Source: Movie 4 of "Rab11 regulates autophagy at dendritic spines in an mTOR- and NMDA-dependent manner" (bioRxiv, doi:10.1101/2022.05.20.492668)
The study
The authors use cultured rat hippocampal neurons to study the early steps of autophagy at dendritic spines, the small protrusions that receive synaptic input. They follow Atg9A, a transmembrane protein involved in starting autophagosome formation, and Rab11, a small GTPase of recycling endosomes.

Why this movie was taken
It accompanies the part on Atg9A distribution in living neurons expressing Rab11a variants. This neuron, from a mature culture (about three weeks), was transfected with GFP-Rab11a and Scarlet-I-Atg9A; the frames are labelled "not treated". Only the Scarlet-I-Atg9A channel is shown, in a single panel, in inverted grey: darker means more signal. GFP-Rab11a is not shown. A magenta arrowhead was added by the authors. Spinning-disc confocal, live; the printed clock runs from 0 to 63 s. The frame interval is not stated for this movie. Scale bar 20 µm.

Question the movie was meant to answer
Where is Atg9A signal found in an untreated neuron, and what does it do over about one minute?

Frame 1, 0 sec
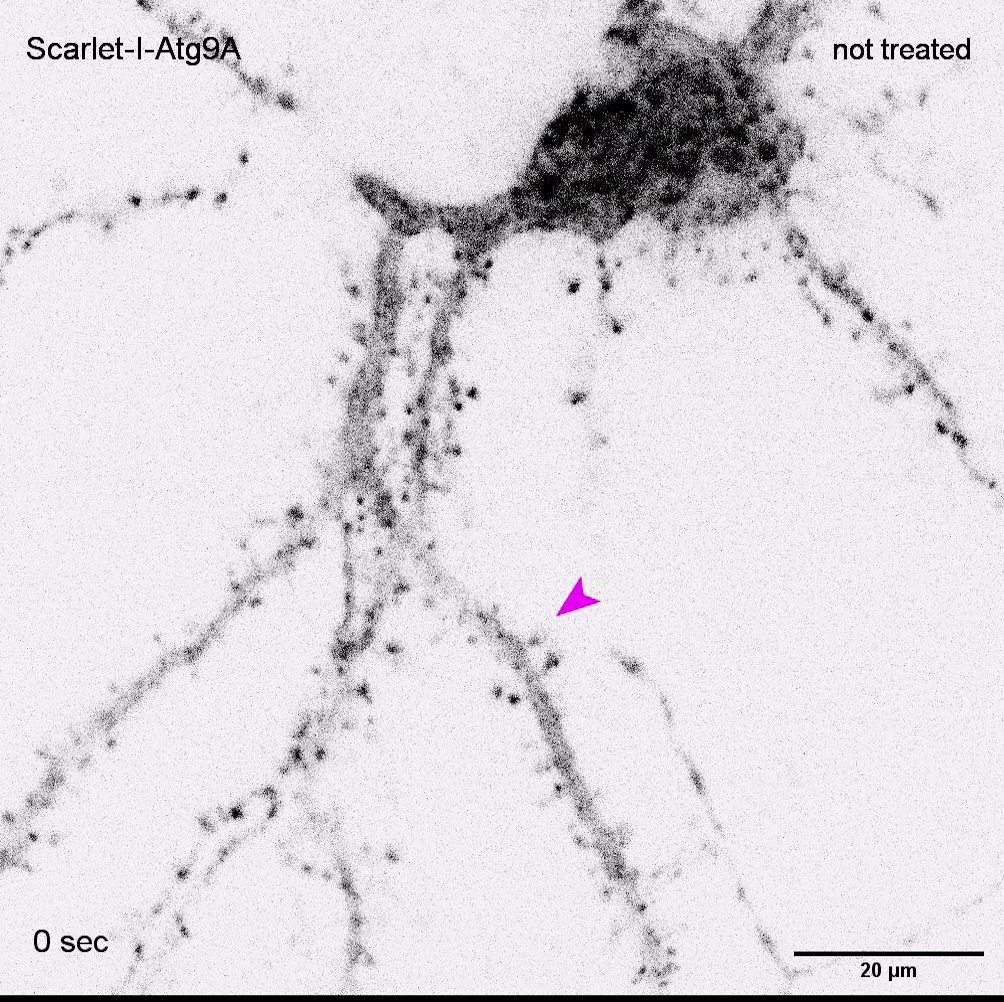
Atg9A is a multipass membrane protein, so the neuron has to move it in vesicles. Work in other cells shows it cycling between the trans-Golgi network, recycling endosomes and the periphery, where Atg9A vesicles help seed the autophagosome membrane and Atg9A scrambles lipids between its leaflets. Rab11 marks recycling endosomes, which in dendrites also carry receptors and membrane to and from spines, so the two pathways could meet at synapses. This untreated neuron expresses both proteins, and the recording asks where Atg9A sits at baseline and whether its carriers move within a minute.

Atg9A is most abundant in the soma, where dense, mottled signal fits the Golgi and crowded endosomes, though thickness and overexpression probably add to it. The dendrites carry a fainter, continuous signal along their shafts, probably small vesicles or other membranes too fine to resolve. Discrete Atg9A puncta lie within the shafts and also beside them, some a micrometre or more out, as expected for spine heads; without a membrane or synaptic marker, that placement is inferred. The arrowhead points to a dendritic stretch with such lateral puncta. A thinner, smooth process nearby has sparse spots and could be an axon. One frame cannot tell moving carriers from anchored ones.

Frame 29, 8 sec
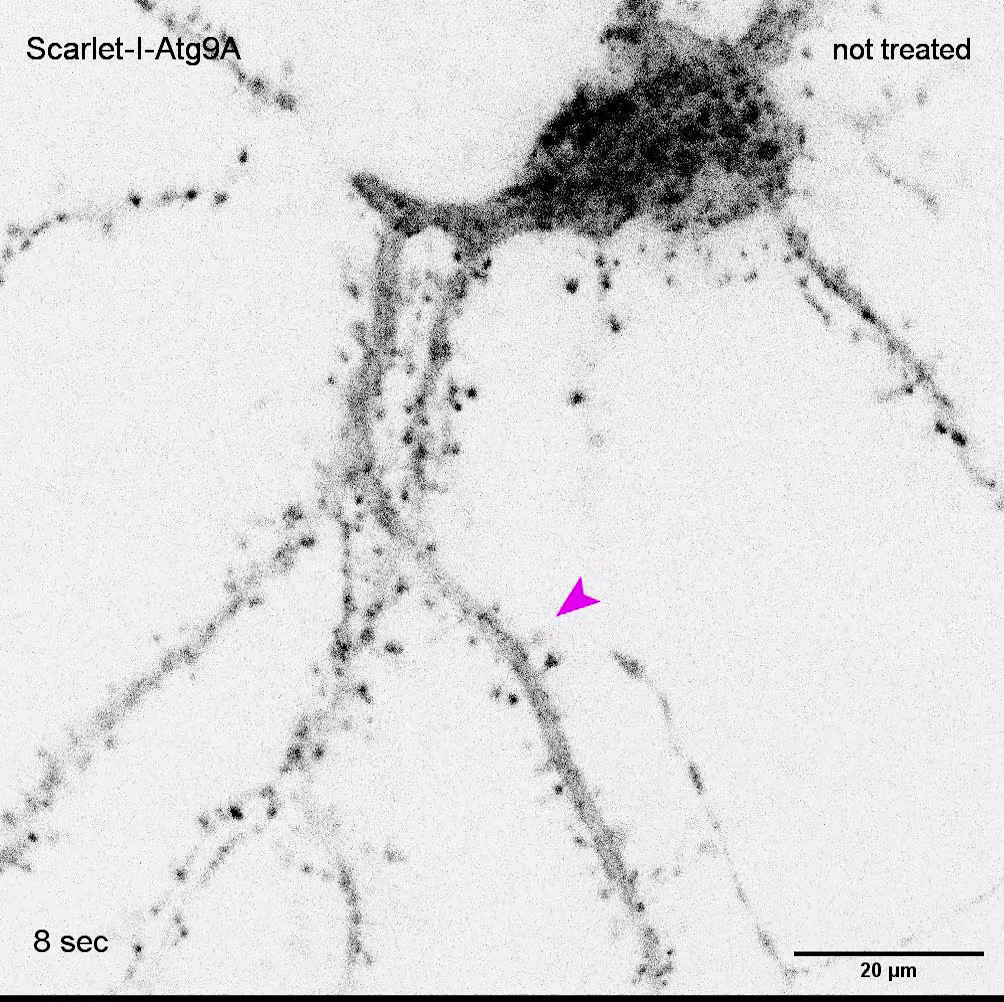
The neuron moves one Atg9A carrier out of a lateral site and into its dendrite. At the arrowhead tip, a small Atg9A punctum sits about 1.5 µm from the shaft, in a probable spine, for the first 5 seconds. It then slides inward and joins the shaft membrane by about 7 seconds, averaging roughly 0.7 µm/s. Faint signal remains at the outer end, so the protrusion itself probably has not retracted, and a focus change would not carry the punctum along its stalk. The speed suits a motor, perhaps myosin VI on spine actin or dynein on a microtubule, since dynamic microtubules enter spines [PMC3214068]; no motor is labelled here. In the companion two-channel recording of this neuron, GFP-Rab11a makes the same move, so the carrier is probably a recycling endosome.

Most other lateral compartments stay put. The denser punctum just beyond the arrowhead keeps its place on a thin Atg9A stalk and gains some signal, through added membrane or better focus. The puncta across that shaft, below the soma and along the primary dendrites also hold position, as do the spots in the thin process. Exit from a spine is therefore rare here, but it takes only seconds.

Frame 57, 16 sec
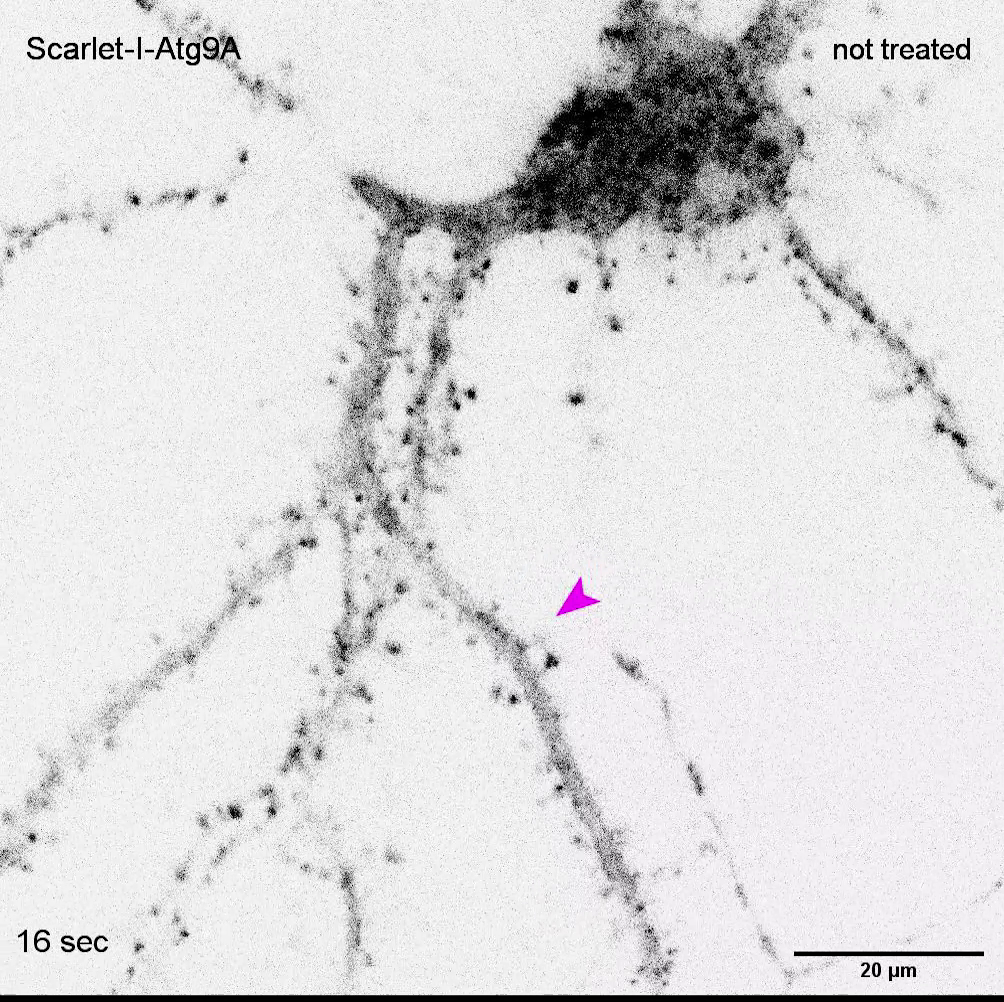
The neuron leaves the vacated site at the arrowhead nearly empty, so the Atg9A that entered the shaft does not return within these 8 seconds. It can no longer be told apart from the other shaft membrane. The denser punctum just beyond it stays in place and stops gaining signal by about 12 seconds. The puncta below the soma and beside the primary dendrites also hold, which still fits confinement in spines.

One other lateral site changes. Beside the dendrite leaving the far side of the soma, a punctum begins to fade while a denser Atg9A patch appears in the adjacent shaft, about 2 µm away, at about 13 seconds. Membrane could have left the spine for the shaft, but nothing is seen crossing between them, so fading by focus beside an unrelated endosome is equally possible. Where the thick primary dendrite meets its branches, an elongated, dense Atg9A patch present from the start persists. It may be endosomes held at a branch, where microtubule tracks divide, rather than a fresh accumulation.

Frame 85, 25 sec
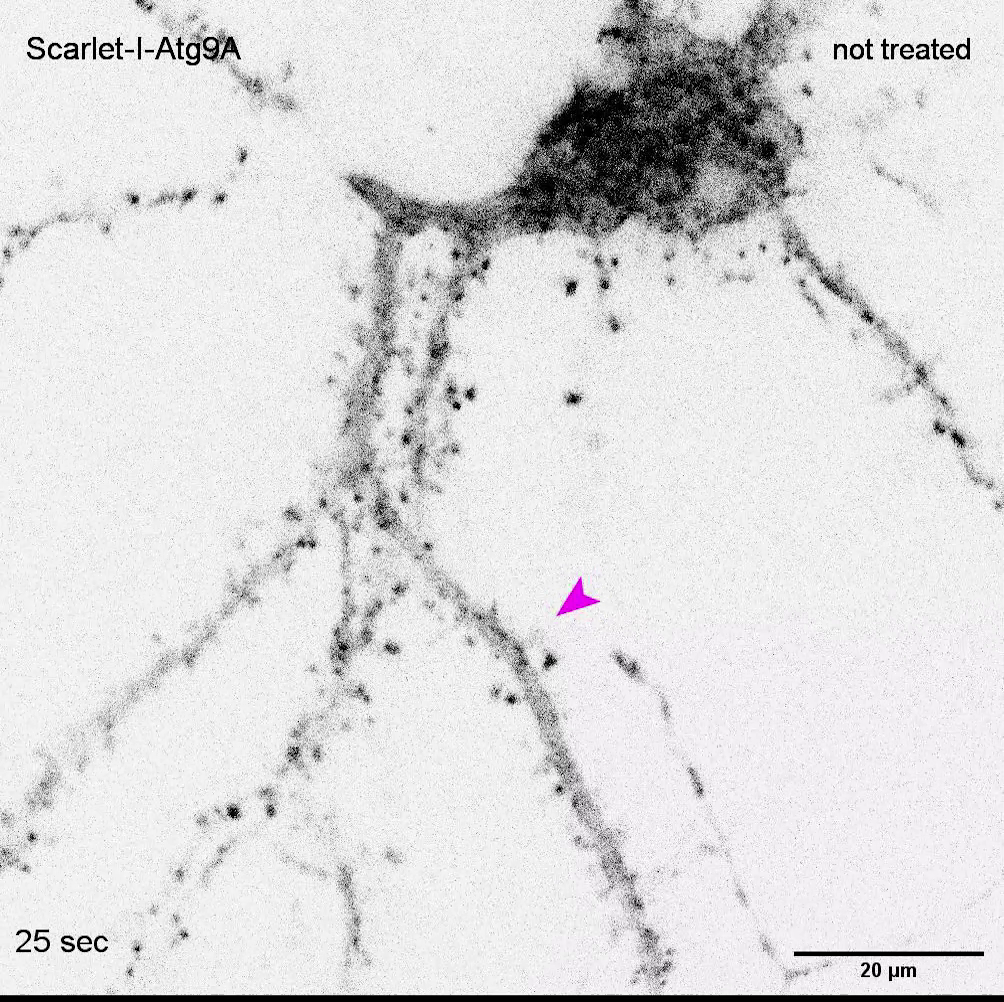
The neuron keeps its remaining lateral Atg9A compartments in place through 25 seconds. The dense punctum by the arrowhead, those beside the primary dendrites and those below the soma shift by no more than a fraction of a micrometre, and the elongated spots in the thin process also stay put. Small jitter within a fixed site is what a vesicle or endosome confined in a spine head would show, though the spine itself, whose actin is dynamic, could be moving instead. The site vacated at the arrowhead does not refill, and the punctum beside the far-side dendrite goes on fading.

The dendritic shaft is less settled. At about 20 seconds a denser Atg9A spot appears in the shaft opposite the arrowhead's persistent punctum. A carrier may have arrived or several may have clustered, but its approach is hidden by the continuous shaft signal. The elongated patch at the dendritic branch stays near its earlier strength, so that pool is held on this timescale. Atg9A membrane in the shaft therefore includes both lasting and changing local concentrations.

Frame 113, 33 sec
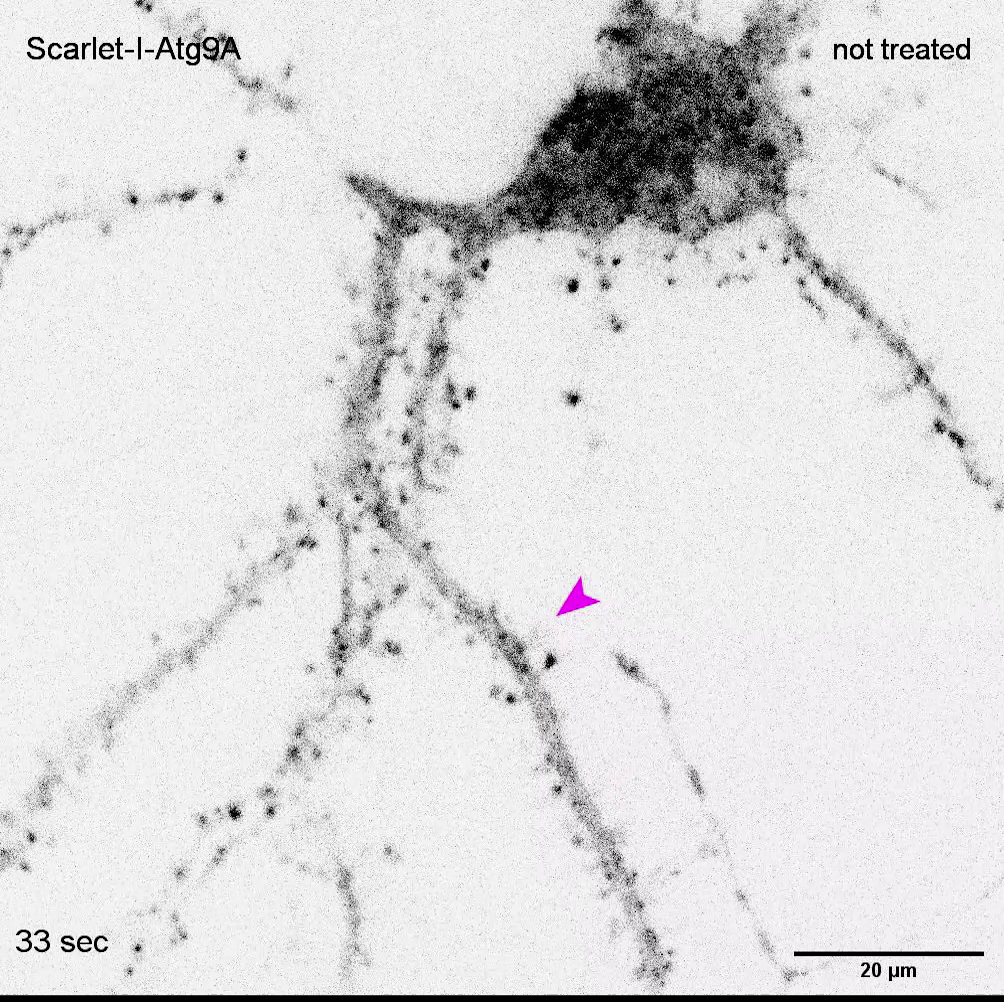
The neuron gathers Atg9A into discrete spots in the dendritic shaft beside the arrowhead. By 33 seconds three spots lie about 2 µm apart, one of them newly bright at about 31 seconds and another creeping slowly away from the soma. Recycling endosomes pausing between short runs would look like this. In the companion recording, Rab11a also concentrates at two of these places. The shaft is coming slightly into focus, which may sharpen the spots, but focus alone would not make one drift along the dendrite.

The lateral compartments stay where they were: no further punctum is seen to merge with a shaft or return to the vacated site. Such persistence favours confinement over a chance pause in transport. The isolated puncta below the soma line a faint, out-of-focus process running from the soma, within roughly 2 to 4 µm of its axis, so they could be spines or swellings of that process. The elongated spots in the possible axon also keep their places. ATG9A vesicles are found in nerve terminals of other neurons [PMC9884207], so these could be boutons, but no marker here tests that.

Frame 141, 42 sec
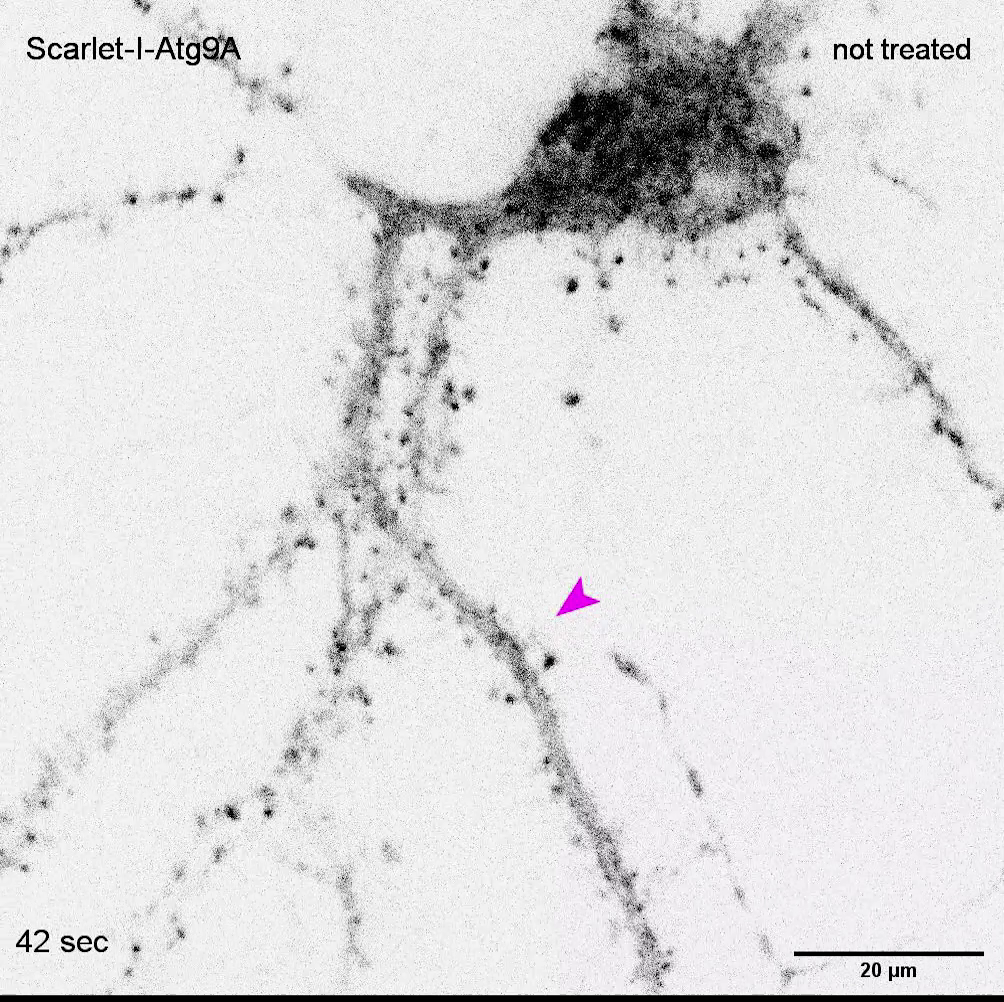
The neuron keeps Atg9A concentrated in the shaft beside the arrowhead through 42 seconds, so the gathering there is more than a passing flicker. Two of the shaft spots stay about 2 µm apart until 40 seconds, then close to about 1.4 µm; the third stays farther from the soma, shifting by under a micrometre. Back-and-forth motion over a micrometre or so fits endosomes that engage a motor briefly and stop again, though a spot in a thick shaft could also be several carriers overlapping.

The lateral puncta beside the primary dendrites, next to the arrowhead stretch and below the soma stay within a fraction of a micrometre and neither split nor fuse. The length of this hold now argues against free diffusion as well as motor transport. Even a slow vesicle, at perhaps 0.01 µm² per second, would be expected to wander more than a micrometre in this time, so the membrane is probably tethered or enclosed in something about the size of a spine head. Exchange of Atg9A molecules within a stationary punctum would go unseen. The elongated spots in the possible axon also stay put, although membrane within them rearranges.

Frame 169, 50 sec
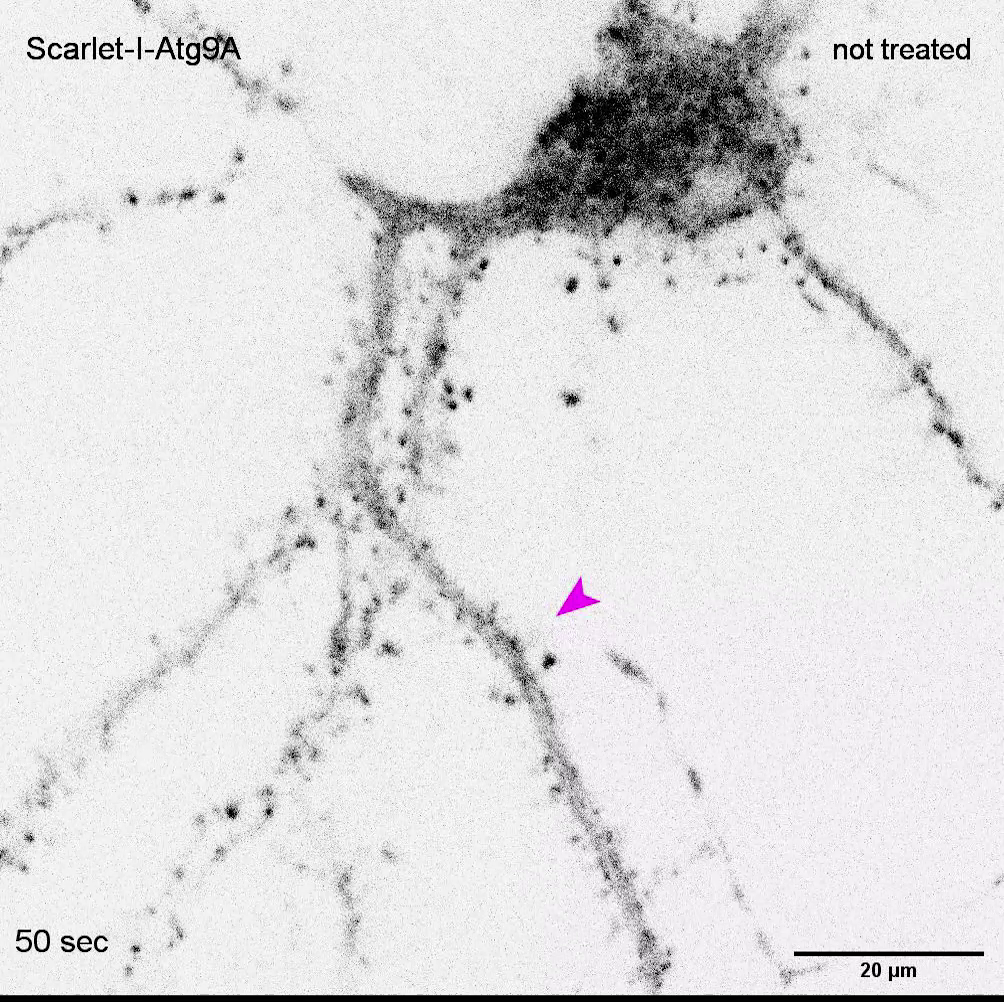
The neuron draws two shaft concentrations of Atg9A together beside the arrowhead. The pair closes to about a micrometre by 44 seconds, and by 47 seconds one spot dominates, at the base of the protrusion from which Atg9A earlier left. Endosomes may have clustered or fused there, or one may have moved past the other; spots this close cannot be resolved well enough to decide.

The lateral sites show no such motion. The puncta below the soma and beside the primary dendrites keep their arrangement, and the dense one by the arrowhead stays in place. Its neighbour across the shaft continues a gradual fade, which bleaching or a small focus shift could cause, and no membrane is seen leaving it.

The convergence is not evidence of autophagy. Atg9A vesicles converging on a forming autophagosome might look similar, but Rab11a endosomes gather and part in resting dendrites too, and no autophagosome marker is present. In other cells an autophagosome takes several minutes to form, so 50 seconds cannot exclude slow or sparse initiation. The stationary lateral puncta are best read as a resident Atg9A pool.

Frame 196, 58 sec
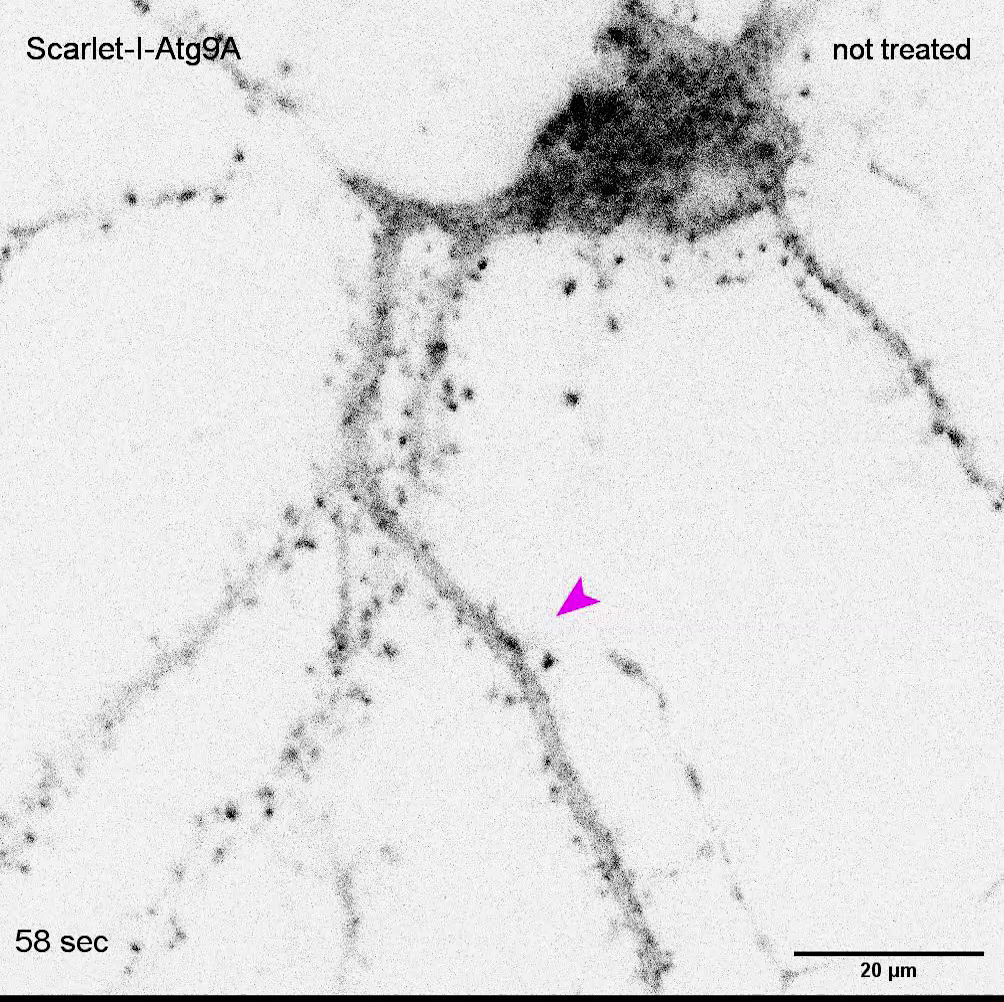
The neuron builds up Atg9A in the shaft beside the arrowhead. From about 53 seconds the spot at the base of the vacated protrusion becomes the densest in that stretch and stays there, while its surroundings change little. Rab11a gathers at the same place in the companion recording, so recycling endosomes are probably stalling there. In other hippocampal dendrites, lysosomes pause at actin patches, some at the base of spines, where myosin Va can tether them [PMC6669925]; a similar trap could hold these endosomes. None is seen entering a spine from this spot.

The isolated puncta below the soma, the cluster beside the primary dendrite and the dense punctum by the arrowhead all hold position, so most likely spine compartments have stayed in place for almost a minute. The punctum across the shaft from the arrowhead remains faint while the arrowhead's dense one stays strong. That makes uniform bleaching a weaker explanation and a local focus change or slow loss of membrane more plausible, though a very dense punctum could hide some bleaching. Slow local exchange between spine and shaft would fit both the mobile and the retained Atg9A.

